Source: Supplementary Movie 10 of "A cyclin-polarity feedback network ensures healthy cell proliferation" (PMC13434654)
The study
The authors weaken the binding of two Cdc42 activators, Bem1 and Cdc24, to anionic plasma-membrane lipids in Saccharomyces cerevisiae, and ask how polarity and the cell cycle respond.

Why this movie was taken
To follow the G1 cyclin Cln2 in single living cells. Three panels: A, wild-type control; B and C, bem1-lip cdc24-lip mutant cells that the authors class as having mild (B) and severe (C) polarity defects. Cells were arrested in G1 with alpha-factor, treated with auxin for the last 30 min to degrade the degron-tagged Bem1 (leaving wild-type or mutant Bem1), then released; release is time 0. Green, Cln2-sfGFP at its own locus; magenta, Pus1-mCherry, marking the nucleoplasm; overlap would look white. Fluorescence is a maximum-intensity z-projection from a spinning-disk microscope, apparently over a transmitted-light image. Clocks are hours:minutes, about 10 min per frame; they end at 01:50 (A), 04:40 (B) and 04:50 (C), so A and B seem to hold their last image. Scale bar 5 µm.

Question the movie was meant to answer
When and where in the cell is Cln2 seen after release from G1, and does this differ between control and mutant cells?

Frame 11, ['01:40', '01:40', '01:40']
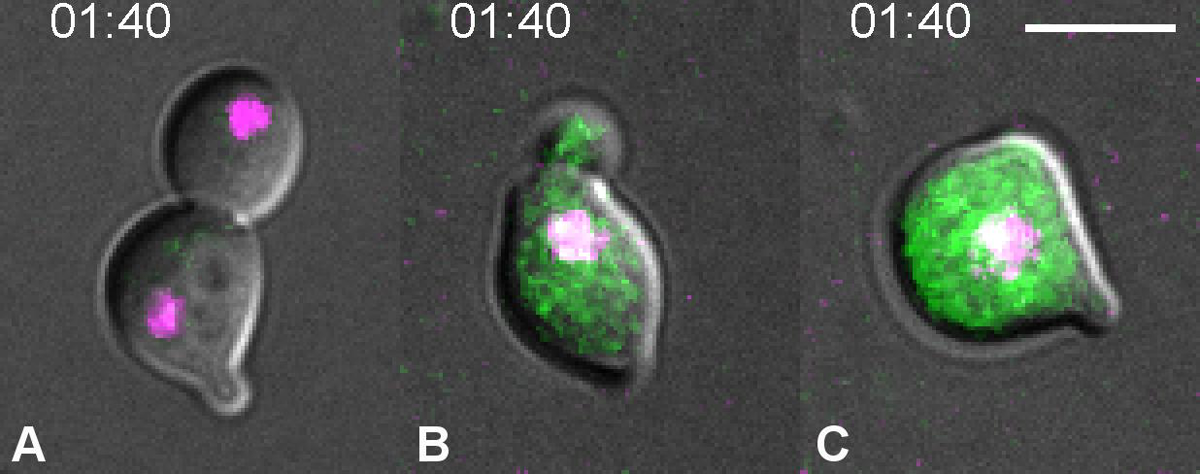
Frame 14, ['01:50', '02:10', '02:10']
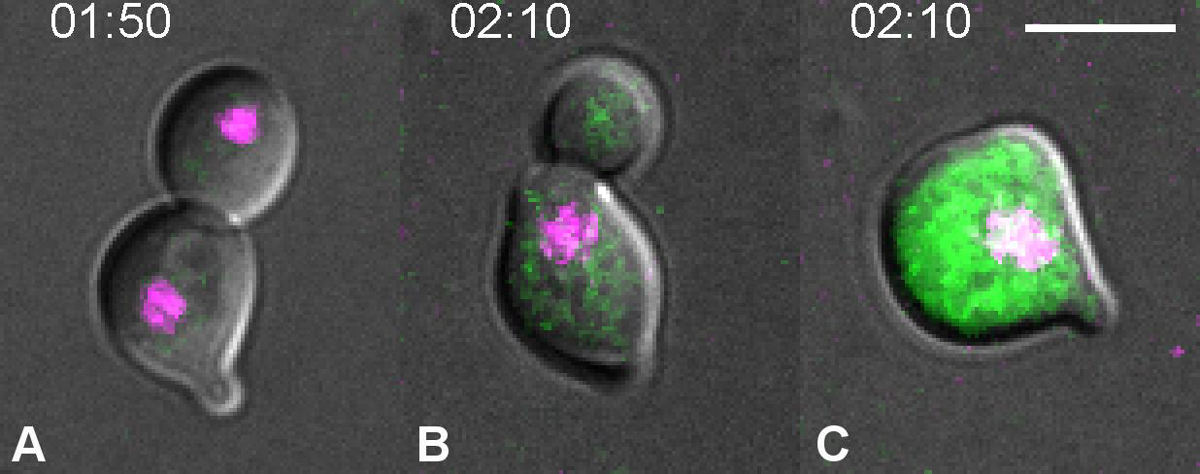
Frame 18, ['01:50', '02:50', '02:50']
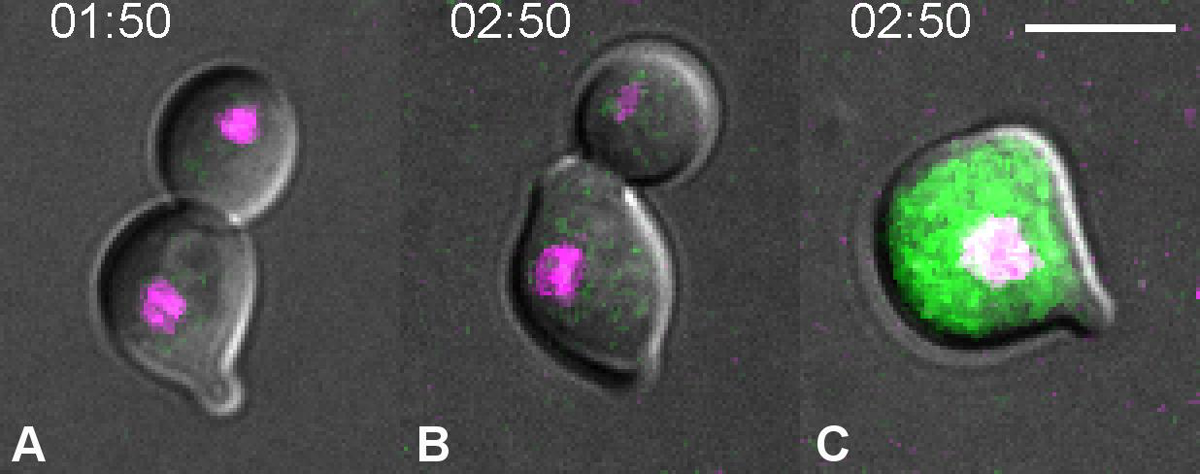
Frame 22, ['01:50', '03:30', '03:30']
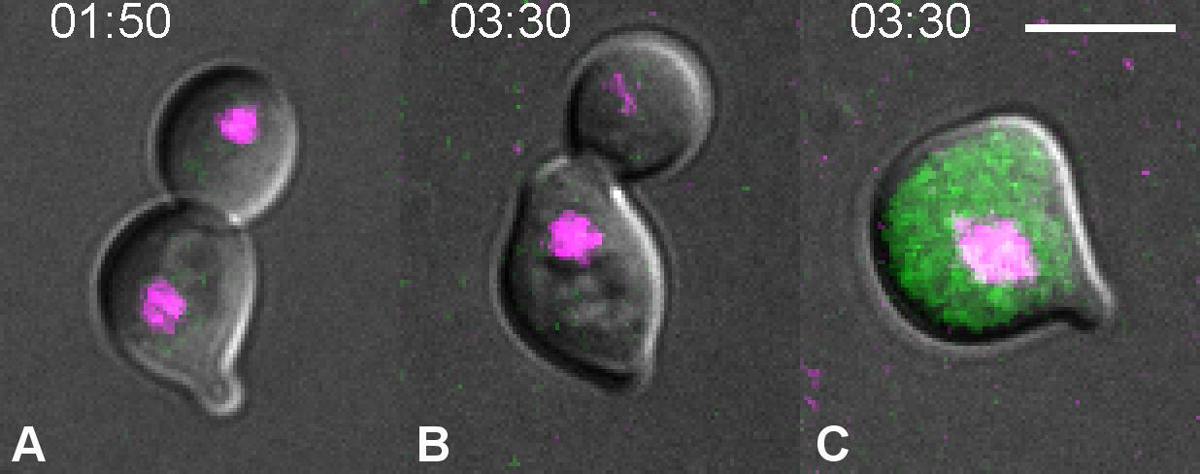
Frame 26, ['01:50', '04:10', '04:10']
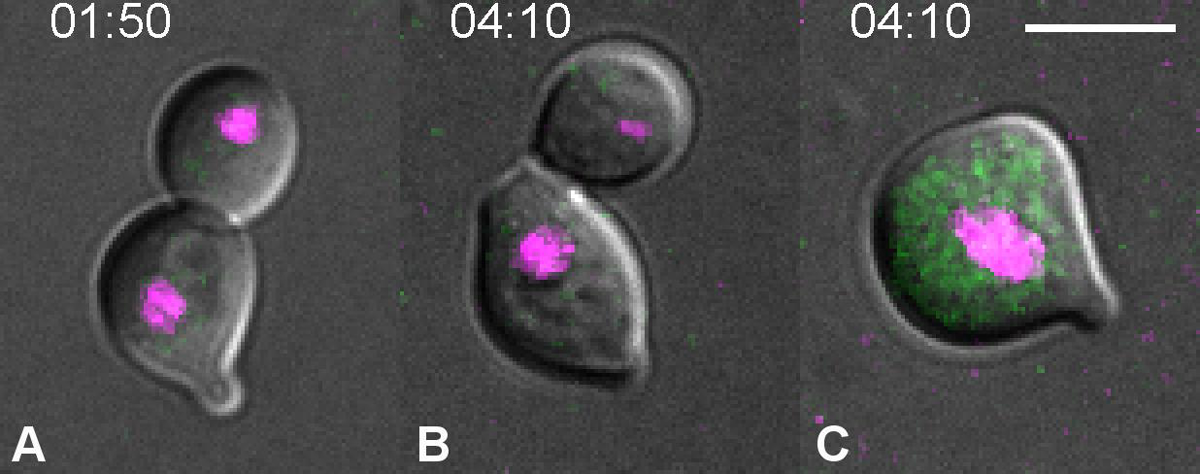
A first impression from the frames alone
In all three cells a rise in nuclear Cln2 signal comes before clearance, even in the severe mutant that never buds. Seen: the control's nucleus loads with Cln2 at 00:30-00:40 and then clears. The mild mutant's nucleus peaks at 01:40 and its Cln2 then falls steeply. In the severe mutant, the nucleus pales between 02:20 and 02:30 while staying in almost the same place, remains pale to 03:10, and the cell-wide fall starts after 02:40-02:50. At 03:00-03:10 the nucleus is still pale while the cytoplasm has already dimmed. The paling without movement at 02:20-02:30, and its persistence as cytoplasm dims, are hard to explain by overlying cytoplasm alone, although the cytoplasm was also near its peak at 02:30. Known: nuclear Cln-Cdk1 helps inactivate Whi5, and Cln2 is destroyed through SCF-Grr1. Inference: nuclear access may be the gate to ending the Cln2 pulse, with polarity only setting when that gate opens. Alternative: both nuclear signal and decline follow from an upstream event such as rising Clb-Cdk1.

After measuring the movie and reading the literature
No nuclear Cln2 surge before severe-mutant clearance
In the one mutant cell shown that never buds, the nucleus only mirrors the cytoplasm around it, whereas one control cell and one mutant cell that does bud show Cln2 briefly enriched in the nucleus around budding, so these movies do not support nuclear entry as the trigger for Cln2 removal.

First, what could not be tested: single-plane ratios in unbudded cells after 150 min, and forced localization of wild-type Cln2 in the mutant. The tests that could be run mostly went against the claim.

The proposal was that all three cells load Cln2 into the nucleus before destroying it, so nuclear access gates the end of the pulse. Enrichment is seen in 2 of 3 cells, and clearly before decline in 1 of 3.

The control nucleus is 2.1, 2.6 and 3.2 times brighter than adjacent cytoplasm at 20-40 min, then dims. The mild mutant's nucleus is nearly even until 80 min, then 2.1- and 2.2-fold at 90-100 min as the bud emerges, hardly moving. But its cytoplasm was already falling, from 100 at 60 min to 55 at 90 min, and at 110 min cytoplasmic patches vary as much as the nucleus.

The severe mutant's nucleus does pale between 02:20 and 02:30, but the cytoplasm beside it brightens too. The ratio returns from a dip of 0.9 to 1.1, having been about 1 since 50 min with the nucleus equally bright at 70 min. Against this reading, the nucleus to whole-cytoplasm ratio climbs to 1.5 at 180-190 min and the local ratio to 1.2; this follows the onset of decline, as the nucleus moves centrally. Clipping and projection could hide a small rise.

The paper's sagittal sections show the mutant mean flat near 1.1 to 150 min, and the control ratio peaking near 50 min, after total Cln2 (Fig. 5d,f). In other movies, a budded cell with NES-tagged cln2-24A clears it without nuclear loading, and an unbudded mutant loses a Cln2 pulse as its ratio falls from 1.3 to 1.05. Favouring the gate, 24A and 22A are nuclear and fall, whereas 24D and unbudded 24A-NES persist, but phosphosite changes confound these. An NLS stabilises Cln2 in PMC5221467, the opposite of the prediction.

So whitening in the severe cell most likely reports total Cln2 (about 80%). What remains is one budding mutant cell with a nuclear shift at bud emergence, where the paper says no enrichment was observed. Faster cytoplasmic loss fits the control in Movie 13, where the ratio rises as cytoplasm falls; import after polarity correction fits the absolute nuclear rise. One cell cannot separate them, and raw green in Fig. 5a shows the shift only modestly. Aligning the authors' single-plane ratios to bud emergence would decide.

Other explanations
1. Nuclear access gates clearance (first reader): about 5%. For: 24A and 22A nuclear and short-lived, 24D excluded and persistent, unbudded 24A-NES persists. Against: C has no rise first; B falls first; budded 24A-NES clears without nuclear loading (1 cell); Movie 13 mutant clears with falling ratio (1 cell); control mean N/C peaks near 50 min, after whole-cell peak near 40 min (Fig. 5d,f); NLS-Cln2 is more stable (PMC5221467). 4T3S persists in the nucleus, but it lacks degradation phosphosites, so it is weak evidence.
2. Cytoplasmic Cln2 is lost first, so N/C rises during decline: about 40% for B. For: ring falls first in B; WT in Movie 13 shows ratio rising as ring falls; PMC5221467. Against: B's nuclear signal also rises absolutely, 90->122; Movie 13 mutant ratio falls instead.
3. Polarity correction permits import at bud emergence: about 35% for B. For: timing with bud; 22A/24A mutants nuclear. Against: one cell, no phosphorylation read-out; could be coincidence.
4. Display or projection artefact in B: about 25%. Against: static nucleus, robust to 36 settings, baseline returns to about 0. For: null 1.85 at 110 min; Fig. 5a raw green shows the shift only modestly.
5. Upstream Clb-Cdk1 switching off CLN2 explains C's slow decline: plausible from established knowledge, no read-out in this movie.

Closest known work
Nearest: PMC5221467 (opened). Cln2 is degraded via Grr1 and Cdc4, part of it in the nucleus; NLS-Cln2 is stabilised and nuclear export destabilises related cyclins. This opposes the gate. Bulk cycloheximide chases, no polarity defect, no single-cell timing.
PMC13434654 (source, opened): same cells, N/C curves and 24A-NES; does not align N/C to decline or budding in mutant cells.
PMC3405998 (opened passages): Cln2 mainly cytoplasmic and targeted by Grr1, itself in both compartments; no single-cell timing.
PMC2797597 (search abstract only): Start feedback, not clearance.
Left as new: only B's transient nuclear shift at bud emergence, one cell.

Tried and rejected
Raw nuclear green as loading: rejected, it follows the ring. Whole-cell N/C as main measure: rejected because thickness inflates central signal; by that measure C does rise, 0.80 (140 min), 1.07, 1.03, 1.21, 1.52, 1.47 (190 min), which goes against my reading, but neighbouring cytoplasm rises with it as the nucleus moves centrally at 170-180 min. Disc nulls: kept with their limits (edge bias; absent in many frames). Ratios at near-zero signal ignored (A after 60, B after 110, C after 240 min). B frame 25 of a check is a segmentation jump. A check returned nothing; replaced by a check.

